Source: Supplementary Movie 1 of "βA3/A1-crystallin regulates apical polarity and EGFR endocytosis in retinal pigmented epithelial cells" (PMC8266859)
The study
The authors compare mice lacking Cryba1, the gene for βA3/A1-crystallin, specifically in the RPE (cKO) with floxed controls. They examine the apical side of RPE cells, EGF receptor signalling and clathrin-mediated endocytosis, using cultured RPE-choroid-sclera flatmounts.

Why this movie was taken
It is the control (Cryba1 fl/fl, 2 months old) of a control/cKO pair. The flatmount was infected with adenoviruses carrying clathrin light chain A with a fluorogen-activated reporter (far-red with MG-ester dye) and LifeAct-TagGFP2 (F-actin), starved of serum for 2 h, given 50 ng/mL EGF, and placed apical side down on the coverslip. TIRF, 100x objective, live at 37 °C. Single greyscale panel; white puncta are clathrin-coated pits. It is not stated whether the F-actin signal is displayed. One image per second for 15 min, according to the legend; about half of the file's frames appear to be repeats. No printed clock or scale bar.

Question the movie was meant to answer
How do clathrin-coated pits at the apical membrane of control RPE cells behave over time after EGF is added?

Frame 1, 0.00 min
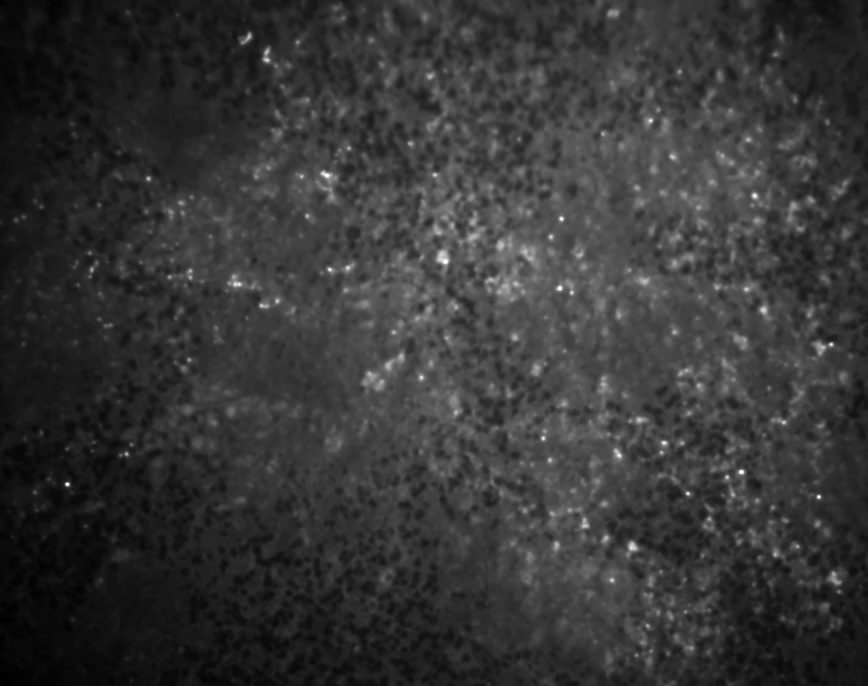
The apical surface of the RPE normally faces the photoreceptors; here it is pressed against the coverslip, so clathrin light chain reports assembly at or near that membrane. Adaptor proteins recruit clathrin to patches of membrane loaded with cargo, the coat bends them into pits, dynamin cuts them free, and the coat is shed. In other cells a productive pit takes tens of seconds to a couple of minutes, whereas abortive ones vanish sooner. EGF-bound receptor is one such cargo, and its uptake shapes how long and from where it signals. After serum starvation, added EGF should engage these receptors, and the movie tests how pits then form, persist and disappear when βA3/A1-crystallin is present.

In this frame, the cells already carry many clathrin structures: compact points that fit single pits, and larger irregular clusters that could be grouped pits, flat lattices or clathrin on endosomes just beneath. They sit over a diffuse haze, probably unassembled cytosolic clathrin. The densely packed dark granules are most likely melanosomes, which exclude or absorb signal; smoother zones lack them, perhaps over nuclei. Seeing these granules suggests light reaches beyond the membrane itself, so not every spot need be a surface pit. One frame cannot show turnover or an EGF effect.

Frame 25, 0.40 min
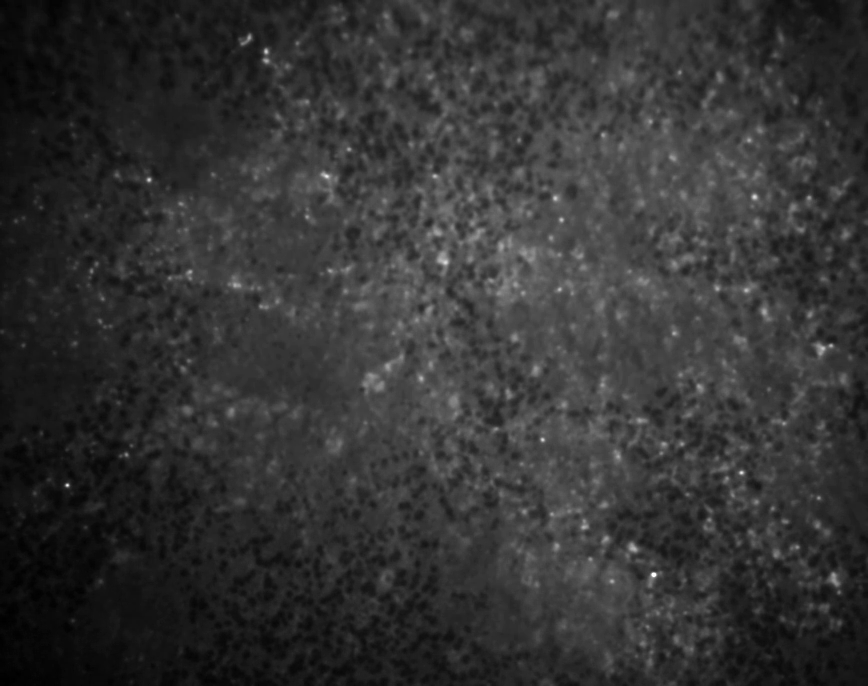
The RPE cells are turning over some clathrin coats while keeping others, so the apical population is mixed rather than uniformly dynamic. Over these 24 seconds, a neighbouring pair of bright puncta in a smoother, granule-poor zone loses more than half its contrast, whereas a typical punctum keeps about three quarters; coat loss or inward movement of finished pits would do this. Nearby, a new compact point emerges in the last several seconds, consistent with clathrin assembling on fresh membrane. Another, among the granules at the end of an elongated cluster, flashes at 0.30 min, dims, and is suddenly bright again in the latest frame. That is quick for assembly, so a clathrin-bearing vesicle or endosome may be moving in and out of the illuminated layer there.

Many isolated puncta and the larger clusters stay in place, which fits slower pits, flat lattices or repeated budding sites. The melanosomes barely move, so drift does not explain these local changes. The whole field also dims, probably from bleaching, so only losses exceeding that decline suggest coat departure. Without a pre-EGF baseline, none of this can be assigned to EGF.

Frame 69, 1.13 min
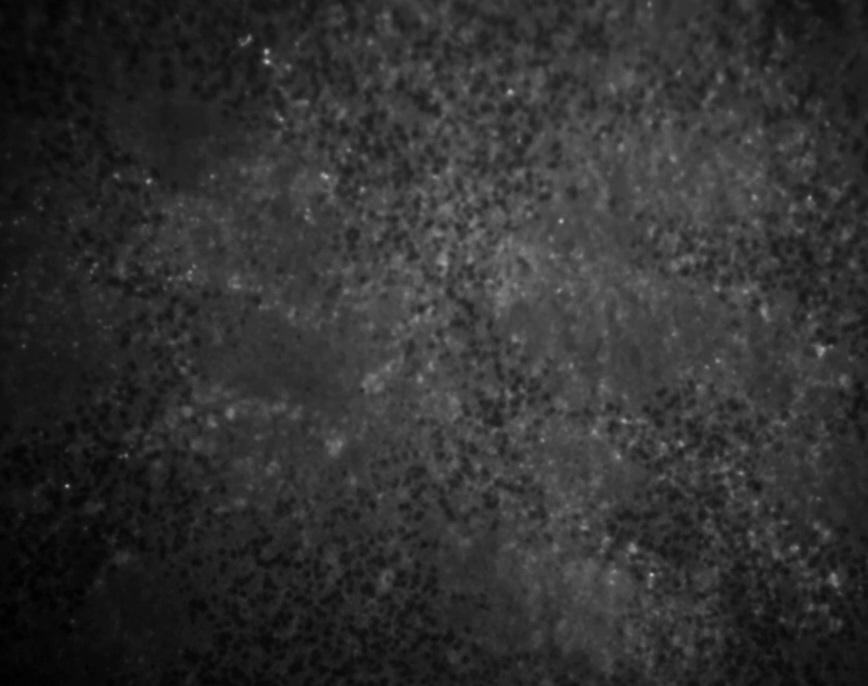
The RPE cells keep turning over clathrin coats, and individual structures now show different lifetimes. In the granule-poor zone, the point that emerged just before 0.40 min is gone about 6 seconds later, after roughly 15 seconds in all, while its neighbour persists throughout. So short a life fits an abortive coat or a passing vesicle better than a finished pit, and the steady neighbour argues against a field-wide focus change. Below them, another punctum fades gradually over roughly 40 seconds, which would fit progressive uncoating or slow departure from the surface. Among melanosomes, a new compact punctum builds from about 0.6 to 0.9 min and stays, consistent with a growing pit, whereas another is bright only around 0.88 min, probably an abortive coat or a passing vesicle.

The brightest punctum at 0.40 min, among granules, drops by about a quarter within some 8 seconds, then loses contrast slowly and is still distinct at 1.13 min, so a rapid arrival left something that stayed. Several clusters and isolated puncta hold position, strengthening the case for long-lived lattices or reused sites. A typical punctum from the first frame now keeps about half its contrast while the overall signal has fallen only about a tenth. Bleaching of clathrin held in coats, uncoating and departure could each contribute, so fewer visible puncta need not mean fewer pits.

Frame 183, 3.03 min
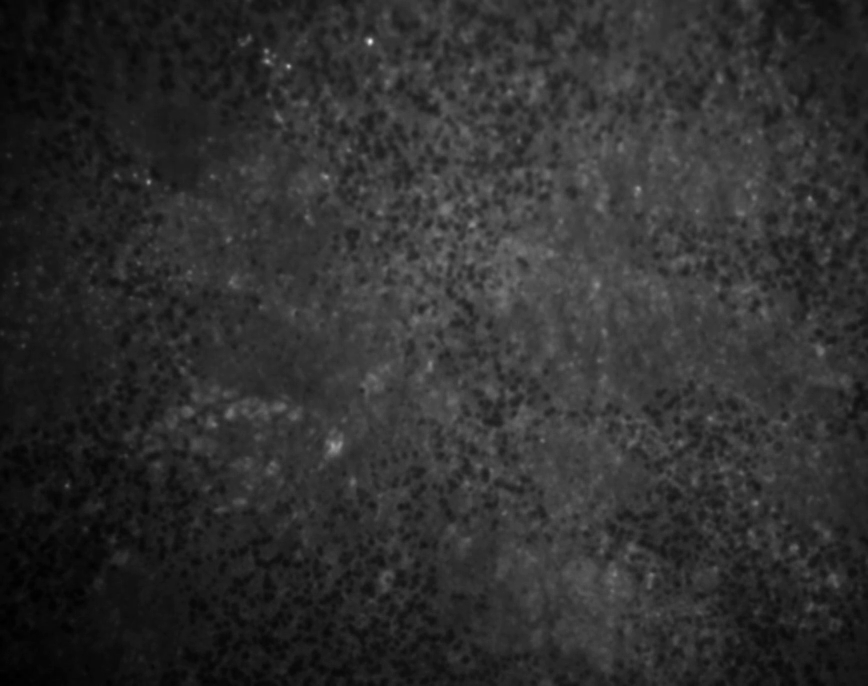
The RPE cells now show what looks like a complete clathrin coat cycle. Among the melanosomes, a punctum is faint at 1.45 min, bright at 1.77 and 2.08 min, weaker by 2.40 min, barely visible at 2.72 min and gone at 3.03 min, without moving. That rise, plateau and fall over roughly 75 to 95 seconds fits a productive pit that assembles, then buds or uncoats, though no dynamin or cargo marker confirms scission. A second compact punctum, nearer the apparent top edge of the tissue, appears by 2.40 min and is still bright, so initiation continues.

A larger irregular cluster brightens in place against the general dimming, and the blurred bodies beside it also stand out more. Clathrin may be accumulating on a lattice or endosomes there, but a slight local change in focus or coverslip contact could do the same. That, plus bleaching, also clouds the loss of fine puncta elsewhere, so it cannot be read as EGF-driven uptake.

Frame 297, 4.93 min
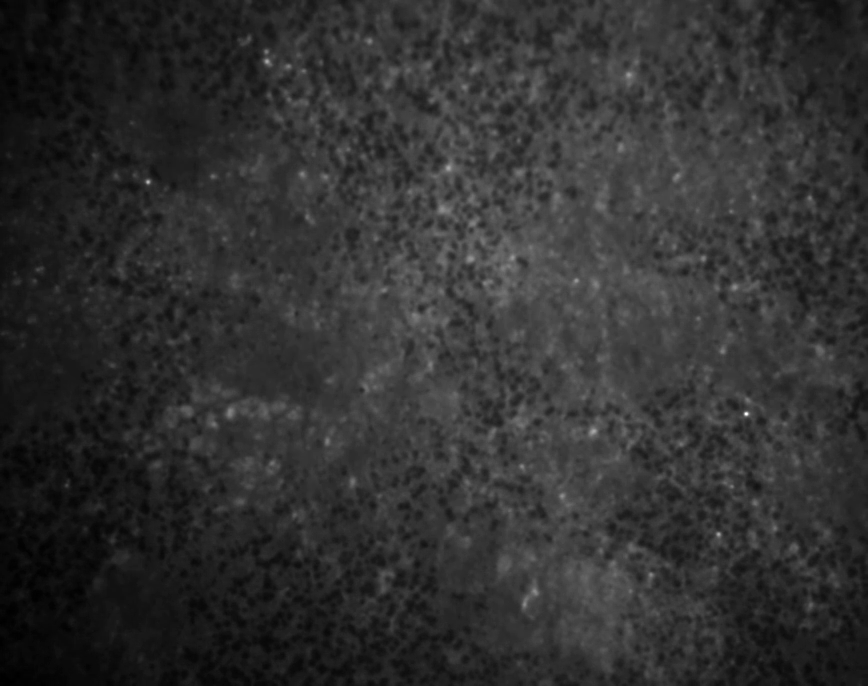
The RPE cells keep starting new clathrin coats as older ones go, with no obvious field-wide burst. Among melanosomes, the site whose coat had vanished by 3.03 min lights up again just after 3.80 min, at first with a short tail, and then dims slowly without leaving. Clathrin thus returns to the same place after about 50 seconds. A reused budding site, the hot spot described in other cells (PMC2731173), would do this. The onset within seconds also fits a carrier arriving, which weakens the reading of the first rise and fall as one finished pit. Another punctum goes from faint at 4.62 to bright at 4.93 min, fitting local assembly. In a smoother zone, a punctum appears within about 8 seconds, by 3.27 min, then dims but lingers, more like a rapidly arriving carrier, although fast assembly is possible.

The compact punctum near the top edge dims progressively but is still visible at 4.93 min, over two and a half minutes after it appeared. That outlasts a typical pit, so bleaching of a stable coat may explain its fading.

The large irregular cluster stays distinct until 4.30 min, then is largely lost while adjacent blurred bodies remain. The field as a whole no longer dims, so selective loss favours local disassembly or endosome departure. A curved structure emerging elsewhere near 4.8 min is too extended for a single pit and may be a clathrin-bearing endosome or clustered coats.

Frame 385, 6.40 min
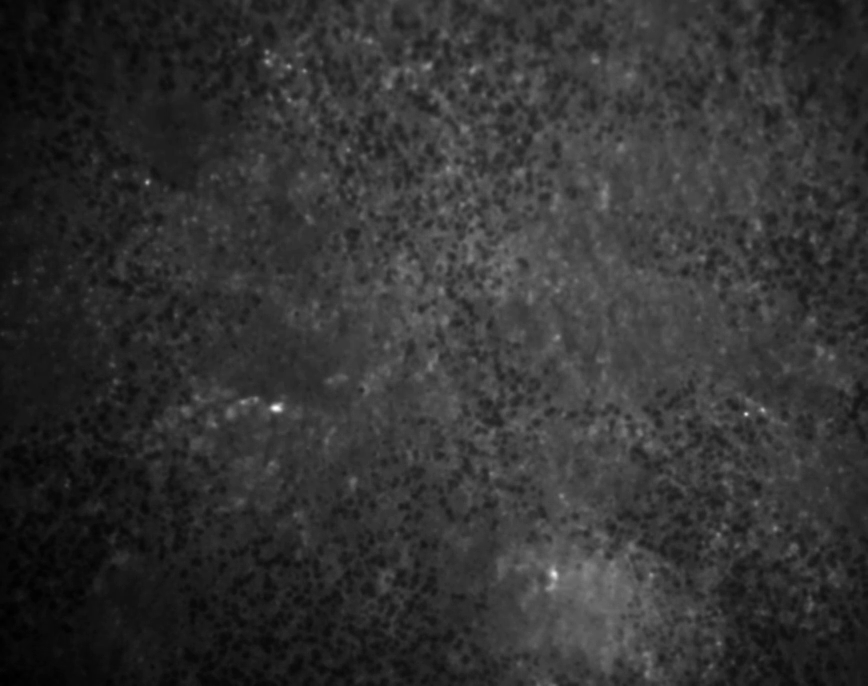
The RPE cells bring large clathrin-bearing structures into the illuminated layer while one patch of apical membrane probably settles toward the coverslip. The curved structure is already fading when, at about 5.40 min, a faint blur beside it becomes a bright two-lobed body within a few seconds. Its lower lobe dims to about half by 5.8 min; the upper stays bright beyond 6.0 min, then declines. Another bright body appears between 5.70 and 5.80 min at the end of the row of blurred bodies and later shrinks slightly. Such abrupt onsets are too fast, and the bodies too large, for typical pit assembly. Endosomes or clustered carriers entering the layer are possible, but so is a membrane fold touching down. Haze around the two-lobed body was already rising before it appeared and keeps rising until about 6.0 min, which favours closer local contact there.

Among the melanosomes, one compact punctum fades between 4.93 and about 5.67 min, whereas a brighter one persists and weakens late as a neighbour strengthens beside it. Several puncta near the top edge also emerge and remain, so new coats probably still form. Without labelled receptor, the large bodies cannot be called EGF receptor endosomes.

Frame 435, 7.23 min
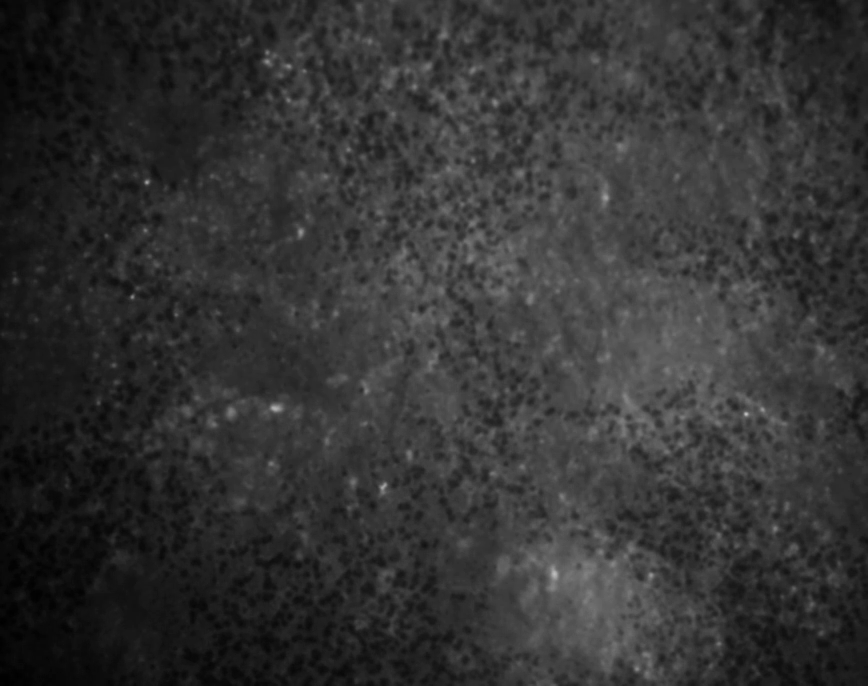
The RPE cells show a slow regional change superimposed on continued turnover of individual clathrin structures. In one granule-poor zone, possibly over a nucleus, diffuse signal climbs from about 6.4 min and is roughly a third higher by 7.23 min, without a matching crop of new puncta. That argues against a burst of pit assembly. The apical membrane there is more likely settling closer to the coverslip, although local enrichment of cytosolic clathrin could look similar; this strengthens the contact explanation for the haze around the earlier two-lobed body.

That body and the one ending the row keep dimming in place. The field as a whole is brightening slightly, so this is a local loss, consistent with bleaching of clathrin that does not exchange, uncoating or withdrawal. Another bright body lights up among melanosomes within a few seconds, between 7.03 and 7.13 min, then weakens by 7.23 min, fitting a carrier passing through the illuminated layer. A compact punctum elsewhere appears by 6.95 min and persists, a better candidate for a new pit. The bright punctum in the melanosome-rich pair remains while its neighbour weakens, so even adjacent coats are not synchronized.

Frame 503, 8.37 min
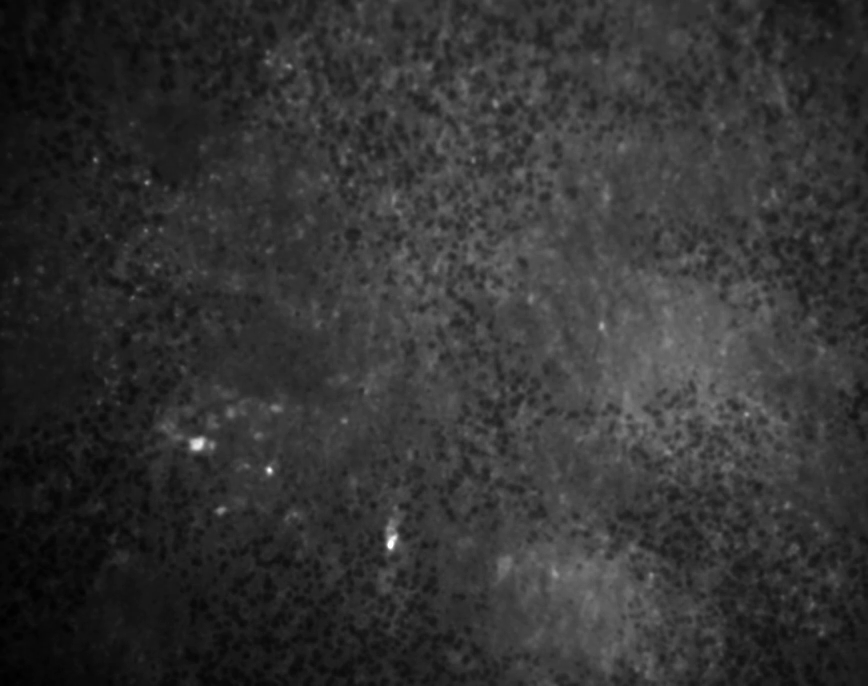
The RPE cells bring another group of large clathrin-bearing structures into the illuminated layer near the row of blurred bodies. One brightens beneath the row between about 8.07 and 8.20 min and persists; a compact punctum follows nearby at 8.17 to 8.27 min, and an elongated body farther off, with a fainter extension, by 8.37 min. Their staggered, sudden onsets favour arrivals or local membrane contacts over single assembling pits; endosomes, clustered carriers or apical folds could each be responsible. Haze around them does not rise, so broad settling explains them less well than it did the two-lobed body, which now fades along with its surroundings. The other hazy zone brightens further until about 8.0 min and then holds.

Between 8.27 and 8.33 min fine detail softens slightly across the whole field, most likely a small focus shift, and then returns. It cannot explain bodies that begin at different moments, but faint puncta lost in those seconds should not be read as departing pits.

Smaller coats remain unsynchronized. A new punctum among melanosomes is visible by 7.42 min and persists, fitting a pit. Another, beside the bright granule-poor zone, flashes up by 7.98 min and then dims, more like an arriving carrier. Without labelled receptor, the clustering of large bodies cannot be tied to EGF.

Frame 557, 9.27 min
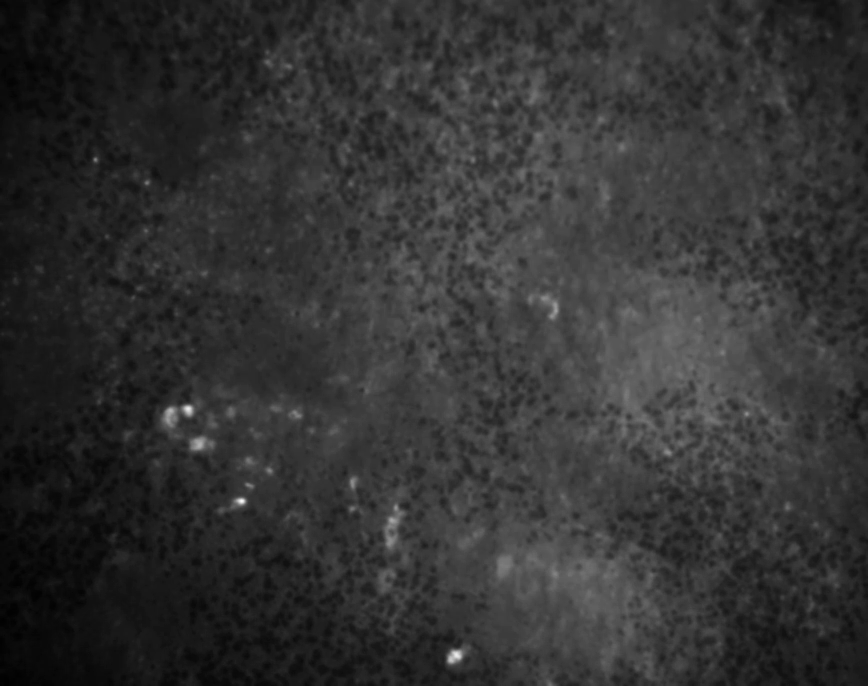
The RPE cells keep adding large clathrin-bearing structures near the apical membrane, in abrupt local steps. An arc and then a compact neighbour light up at the end of the blurred row between 8.37 and 8.67 min, another arc appears near the hazy granule-poor zone by 8.52 min, and a further body emerges by 9.12 min. Most then stay put and dim. The elongated body gains segments and resolves into a beaded chain with dark centres as its bright end fades, as if signal lines vesicles or wraps melanosomes. Endosomes rising to the surface remain plausible, but folds or apical processes touching the coverslip, or displayed F-actin, could also produce arcs and chains.

Smaller coats remain unsynchronized: the compact punctum near the row dims by 8.67 min as its neighbour strengthens, while two puncta among distant melanosomes persist. Fine detail is slightly softer across the field for most of this interval, sharpening only briefly near 9.15 min, so focus as well as bleaching obscures the number of small pits. The large structures appear one by one while that softness is steady, so they are not its product. No EGF-linked burst is evident.

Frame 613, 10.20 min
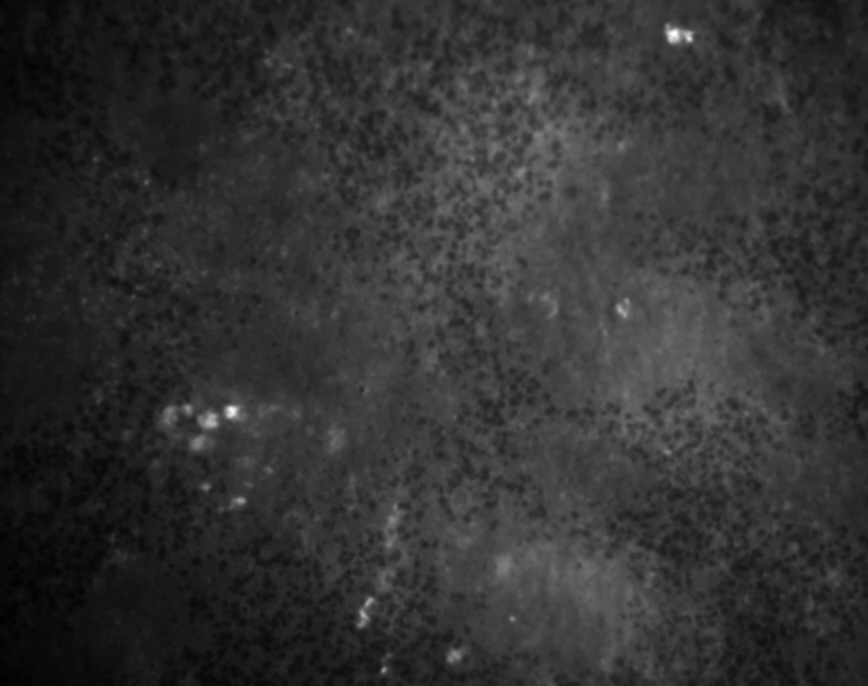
The RPE cells keep exposing large clathrin-bearing structures near the apical membrane one after another, now partly along a line. The beaded chain gains a bright jointed segment at its far end by 9.73 min and a spot beyond it by 9.88 min, while its older part fades. This stepwise extension fits apical folds, or possibly a cell border, progressively meeting the coverslip better than independent endosomes, though carriers moving along a track could do the same. Diffuse signal also climbs over a melanosome-rich region toward the top edge while the earlier hazy zones decline. That fits apical contact shifting from one part of the tissue to another.

A body by the hazy zone lights up by 9.42 min, then dims into a ring around a dark centre, as if signal surrounds a vesicle or melanosome. A two-lobed body appears far away by 9.73 min, and two in the blurred row brighten between 9.88 and 10.20 min. Abrupt onset followed by fading in place could reflect unbleached material entering the light, as well as uncoating or withdrawal.

One compact punctum in the lower hazy zone appears within a few seconds near 9.9 min. It is a possible new pit, although that onset is quick for assembly. Fine detail softens slightly again across the field near 9.6 min, so faint coats are harder to follow.

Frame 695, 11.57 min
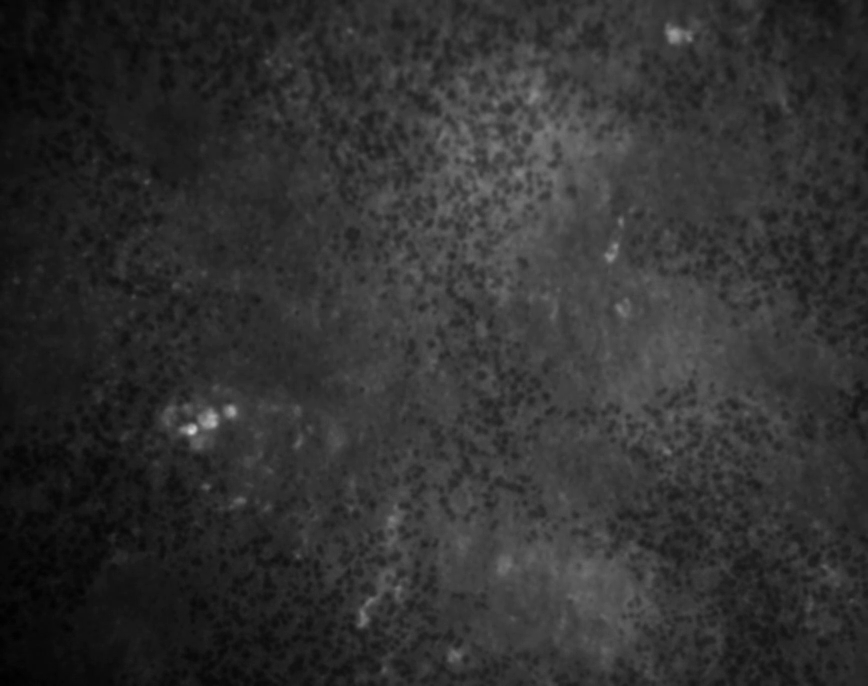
The RPE cells continue to reveal large structures in sudden local steps, while few small coats visibly turn over. The beaded chain gains a side branch by 10.65 min that joins its jointed segment and then fades in place. Branching fits a network of apical folds or a cell border meeting the coverslip somewhat better than carriers on one track, though clustered carriers remain possible. A second short line appears above the ringed body beside the hazy zone by 11.12 min and strengthens through 11.57 min. Diffuse signal over the melanosome-rich region toward the top edge reaches its height near 11.0 min and then levels off, again without a crop of new puncta, which favours closer contact over pit assembly.

In the blurred row, one body brightens by 10.43 min and later dims, and another lights up beside it by 11.33 min. These staggered onsets suggest separate local arrivals or contacts rather than a focus shift.

The possible new pit in the lower hazy zone weakens to less than half its peak by 10.43 min and is nearly lost by 10.65 min. Clearly visible for about half a minute after a very quick onset, it fits a short-lived coat or a passing vesicle better than a finished pit. A few isolated puncta among melanosomes persist, so coat lifetimes remain mixed.

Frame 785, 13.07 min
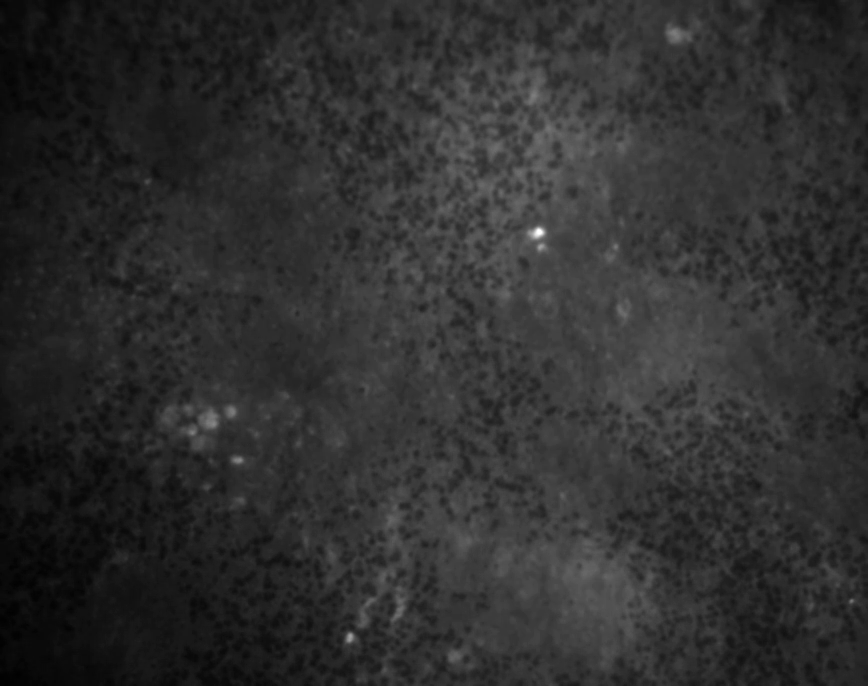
The RPE cells keep bringing bright structures into the illuminated layer at scattered sites, while confirmed pit turnover stays sparse. The brightest appears at the edge of a melanosome-rich area: a faint blur at 12.07 min becomes an intense compact body by 12.32 min, then a smaller companion strengthens just below it. Blur before brightness fits a carrier rising from deeper, or a fold touching down, better than gradual coat assembly at one pit.

The beaded chain's side branch brightens again by 12.07 min, then fades, and a spot beyond the chain's far end lights up by 12.57 min. Renewed activity along the same path still favours a fold or border, though repeated carrier arrivals would also fit. A compact body below the blurred row is bright by 12.07 min and dims by 13.07 min; the row itself and the short line near the ringed body fade in place.

One isolated punctum among melanosomes persists, consistent with a long-lived coat. These staggered events show no synchronized response attributable to EGF.

